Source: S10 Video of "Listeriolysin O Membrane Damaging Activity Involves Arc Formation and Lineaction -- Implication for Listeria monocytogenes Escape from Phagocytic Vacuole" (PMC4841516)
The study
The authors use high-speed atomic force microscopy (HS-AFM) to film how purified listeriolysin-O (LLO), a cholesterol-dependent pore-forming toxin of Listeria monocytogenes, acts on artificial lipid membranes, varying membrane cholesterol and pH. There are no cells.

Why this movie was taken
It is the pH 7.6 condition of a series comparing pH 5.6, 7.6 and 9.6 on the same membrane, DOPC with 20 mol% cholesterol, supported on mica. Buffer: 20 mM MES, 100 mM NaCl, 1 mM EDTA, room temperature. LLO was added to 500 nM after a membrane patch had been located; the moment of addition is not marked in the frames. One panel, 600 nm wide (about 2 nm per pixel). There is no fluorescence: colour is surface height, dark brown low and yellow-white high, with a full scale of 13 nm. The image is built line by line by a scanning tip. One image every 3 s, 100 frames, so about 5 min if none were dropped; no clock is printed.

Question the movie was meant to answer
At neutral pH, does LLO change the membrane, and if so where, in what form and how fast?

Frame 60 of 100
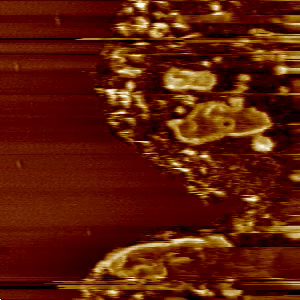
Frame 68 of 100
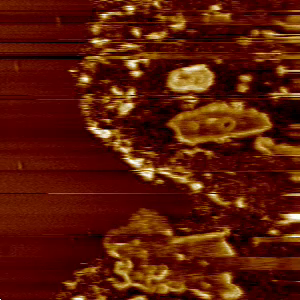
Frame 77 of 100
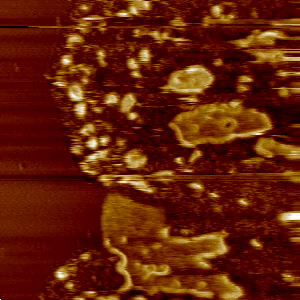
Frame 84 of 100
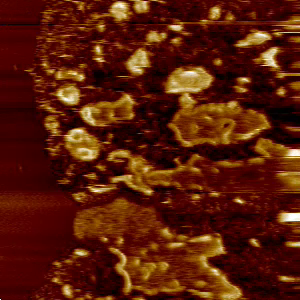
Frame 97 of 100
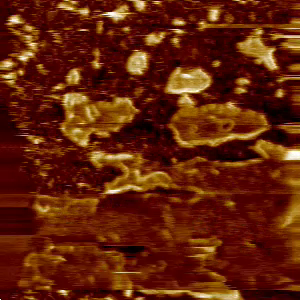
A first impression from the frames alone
The LLO-lined island barely shrinks while the parent bilayer beside it is consumed. The frames show the island keeping nearly the same length, width and angular outline from about frame 66 to 100, roughly 100 s, while the parent rim keeps receding in the same bath. Its half-width is about 40 nm, so erosion at about 2 nm/s from its edges would have removed it in about 20 s. The early loss of its upper lobe and the breaks in its border show that it is not simply inert. I infer that the lipid left here has become resistant: its cholesterol may be tied up or depleted, its sites saturated with LLO, or its edge permanently capped. This would make the attack self-limiting on fragments but not on the parent sheet, where mobile cholesterol can be resupplied.

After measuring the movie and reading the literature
Raised island persists while its parent membrane vanishes
In one film of the Listeria toxin eating an artificial membrane, a flat island slightly higher than the membrane hardly changed for about 100 s while the membrane beside it receded; what the island is made of, and why it lasts, is untested.

What could not be tested comes first. There are no lipid, cholesterol or toxin labels, no scan-paused control, and no second movie at pH 7.6. The cause of the effect is therefore inference from one field.

The observation itself holds. From frame 66 to 100 the island's edges move at no more than 0.09 nm/s, while the parent front in the same rows and scans recedes at about 1.6 nm/s. At that rate an island of 39 nm half-width would have gone in about 25 s. The strictest area measure is flat; looser ones fall by 12-17 nm2/s, so a loss of up to about a tenth is possible. Meanwhile the smooth parent falls from 153,000 to 38,000 nm2 between frames 60 and 92. Of four plateaus followed, two are static, one grows, and one spreads until its smooth part is abruptly lost at frames 97-98 in disturbed scan lines.

The first reader took the island to be parent bilayer that became resistant. Two things complicate that. The island stands higher than the parent in the same images, by roughly 1 to 2.5 nm on a provisional scale. And a similar plateau at the bottom rises where parent still lay, from about 3 to 6 units, while parent alongside stays near 4.5. The island is thus probably not unchanged parent.

I first read it as newly assembled behind the front, because its outline enlarges at frames 43-49. My own measurement speaks against that: after the front passed, the left half of the site stayed at 5-8 units and never fell to the floor near 2.5. The better fit is membrane altered in place by toxin, coated or lifted. New assembly, a second lipid sheet and a capped but otherwise ordinary fragment all remain open. Thickness cannot settle it, since the parent-to-floor step is lost in baseline tilt. Cholesterol depletion is untested.

None of five other movies shows a matching island by eye, but none shares the pH. The source paper prints the island twice in Fig 4a without comment, states that prepore-edged borders do not propagate, and leaves the fate of the retracting lipid open. Elevated rims and peptide-lipid aggregates during edge erosion are known for the peptide Pep-1. What is left as new is the timing of one raised, non-eroding island against a moving front. A repeat with labelled lipid and toxin, and with scanning paused, would decide it.

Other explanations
1. New assembly of displaced lipid and toxin behind the front, about 20%. For: outline enlarges at frames 43-49, dark pocket at 41-44, left island grows. Against: the left half of the site measured 5.0-8.0, never floor level, at frames 40-49; part of the left island's growth is merging. I preferred this at first and lowered it for that reason.
2. Second lipid sheet lying on parent or on adsorbed toxin, about 15%. For: island-to-floor step 3.3-3.9 nm, smooth sheet. Against: step above parent only about 2 nm; wide spread.
3. Otherwise unchanged parent fragment with a permanently capped rim, about 15%. For: bright rim about 3 units above the interior; the paper says prepore-edged perimeter does not propagate; one bright arc persists in S5. Against: plateau higher than parent; the lower sheet's smooth edge without a bright rim also lasted about 60 s, though it moved leftward.
4. Cholesterol tied up or depleted, about 5%. No measurement for or against.
5. Artefact, about 5% for the stasis: neighbouring features change in the same frames and frame differences stay 12-17 grey levels. Tip involvement is a wider worry: frames 97-98 show the lower sheet lost in disturbed lines.

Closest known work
Nearest opened: PMC4841516 (source). Same: the island is visible in Fig 4a, and borders edged by prepore LLO are said not to propagate. Left as new: the measured stasis of one island against the moving front, and its greater height.
PMC12735085 (passages opened): peptide Pep-1 erodes bilayer patch edges and makes elevated rims and peptide-lipid aggregates. Differs: a peptide, slow AFM, and in the passages read no island timed against a front.
PMC4381977 (suilysin AFM), PMC5064453 (Cyt2Aa2 aggregates) and PMC8459938 (review): abstracts only, so not tests.

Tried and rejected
Rejected reading: that the island grew over bare floor. The height at its left half never reached floor level. Rejected measures: masks merged with neighbours; a window that clips the top edge; a parent mask that leaked, replaced by a row-wise detector, which still reads slightly jagged. Absolute heights and the parent-floor step were too noisy for thickness. Total raised area of 76,000 to 128,000 nm2 includes rim debris and is not used as evidence of lipid gain. A check returned nothing and was repeated as a check. S8 and S9 were judged by eye; S6 was not opened.

